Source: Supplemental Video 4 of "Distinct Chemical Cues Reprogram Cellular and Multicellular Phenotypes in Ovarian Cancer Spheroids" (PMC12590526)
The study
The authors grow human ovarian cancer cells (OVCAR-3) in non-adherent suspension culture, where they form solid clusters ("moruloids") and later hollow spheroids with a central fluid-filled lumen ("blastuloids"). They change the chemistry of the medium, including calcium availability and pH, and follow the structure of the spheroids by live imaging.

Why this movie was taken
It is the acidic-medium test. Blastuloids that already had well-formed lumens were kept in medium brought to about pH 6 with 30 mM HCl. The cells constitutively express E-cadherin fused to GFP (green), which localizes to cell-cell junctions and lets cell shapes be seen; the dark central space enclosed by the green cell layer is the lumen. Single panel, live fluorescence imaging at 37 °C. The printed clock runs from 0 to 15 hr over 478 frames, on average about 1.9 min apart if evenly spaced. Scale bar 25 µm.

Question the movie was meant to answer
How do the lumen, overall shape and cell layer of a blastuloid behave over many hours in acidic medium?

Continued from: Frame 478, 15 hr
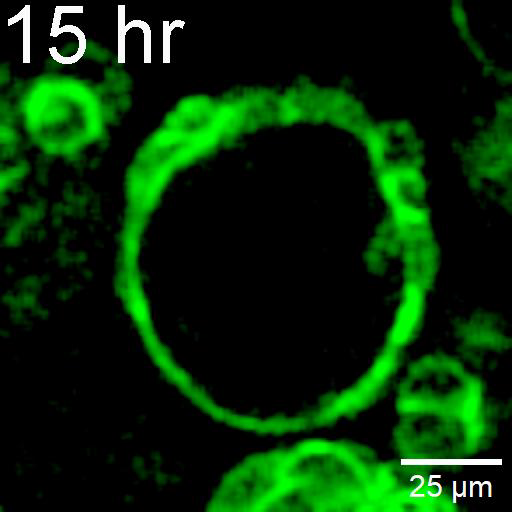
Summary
The blastuloid works as a sealed, fluid-filled epithelial shell. Cells joined by E-cadherin enclose a lumen that, in earlier OVCAR-3 work, fluctuates in size (PMC8358442). Here it stays inflated throughout. Its mean diameter in section was about 70 µm at 0 hr, rose to about 73 µm in the first hour as domed lower cells flattened, dipped to about 67-69 µm from 6 to 9 hr while lower cells domed outward, and regained about 71 µm within some 12 minutes as they flattened again. A tilting section could explain part of this. A poorly labelled cell on the right held its neighbours about 12-14 µm apart for hours without deflation. Just before 13 hr the neighbours closed together there in roughly 20 minutes, the cell's inner rim bowed into the lumen, and the lumen became modestly oval, ending at about 65 by 73 µm. An attached bulge then projected into the lumen at that place. The shell rocked back and forth, probably passively, since cells kept their neighbours.

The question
In acidic medium the lumen persists for more than 15 hr, the shape goes from nearly circular to slightly oval, and the layer stays a connected shell whose cells dome and flatten locally. The key result is that it does not cycle. In the same study's untreated E-cadherin-GFP blastuloids, lumens fell to about half their diameter and partly refilled within 12 hr; here mean diameter varied by under 10%. Nor does it resemble lost adhesion: with EDTA a blastuloid collapsed within about half an hour, and in basic medium lumens closed within about three hours. Acid therefore appears to hold this blastuloid in its inflated state, which is also how the authors describe it. The 0, 8, 10 and 15 hr frames show this best. The answer is clear for this spheroid, but limited: one spheroid in one section, no record of its cycling before acid, comparison spheroids imaged separately, and no check that the pH held or that its cells could still contract. The movie does not show why cycling stops. Reduced ion pumping, altered contractility or junctions that do not open are all possible.

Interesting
First, acid appears to suppress cycling without dissolving junctions. In regenerating Hydra, inflation-deflation cycles are osmotically driven (PMC8664257); here acid might slow pumping, so that pressure never reaches a point of release, or block contraction. I am fairly confident of the arrest and have low confidence in either cause. Lumen pressure, a dextran leak assay and myosin or ion-transport inhibitors at neutral pH would separate them, and returning to pH 7.4 would test whether cycling resumes.

Second, the poorly labelled cell was probably squeezed into the lumen just before 13 hr: its neighbours met along its outer side, and a bump on the lumen side of the seam later spanned about 10 µm. The narrowing came mostly with this closure and without a thicker lower wall, as expected if the ring lost one cell's length. In other epithelia, extrusion removes cells while keeping the barrier (PMC10482390). I have moderate confidence, because the section also shifted and the cell never came free. Membrane, nuclear and caspase markers in 3D would test it.

Third, lower cells flattened when the lumen widened (first hour, 9 hr) and domed when it narrowed (6 hr). Fluid content and wall stretch may be coupled. I have low to moderate confidence because tilt could mimic this, especially at 9 hr; 3D volume imaging with gentle lumen puncture or reinflation would test it.

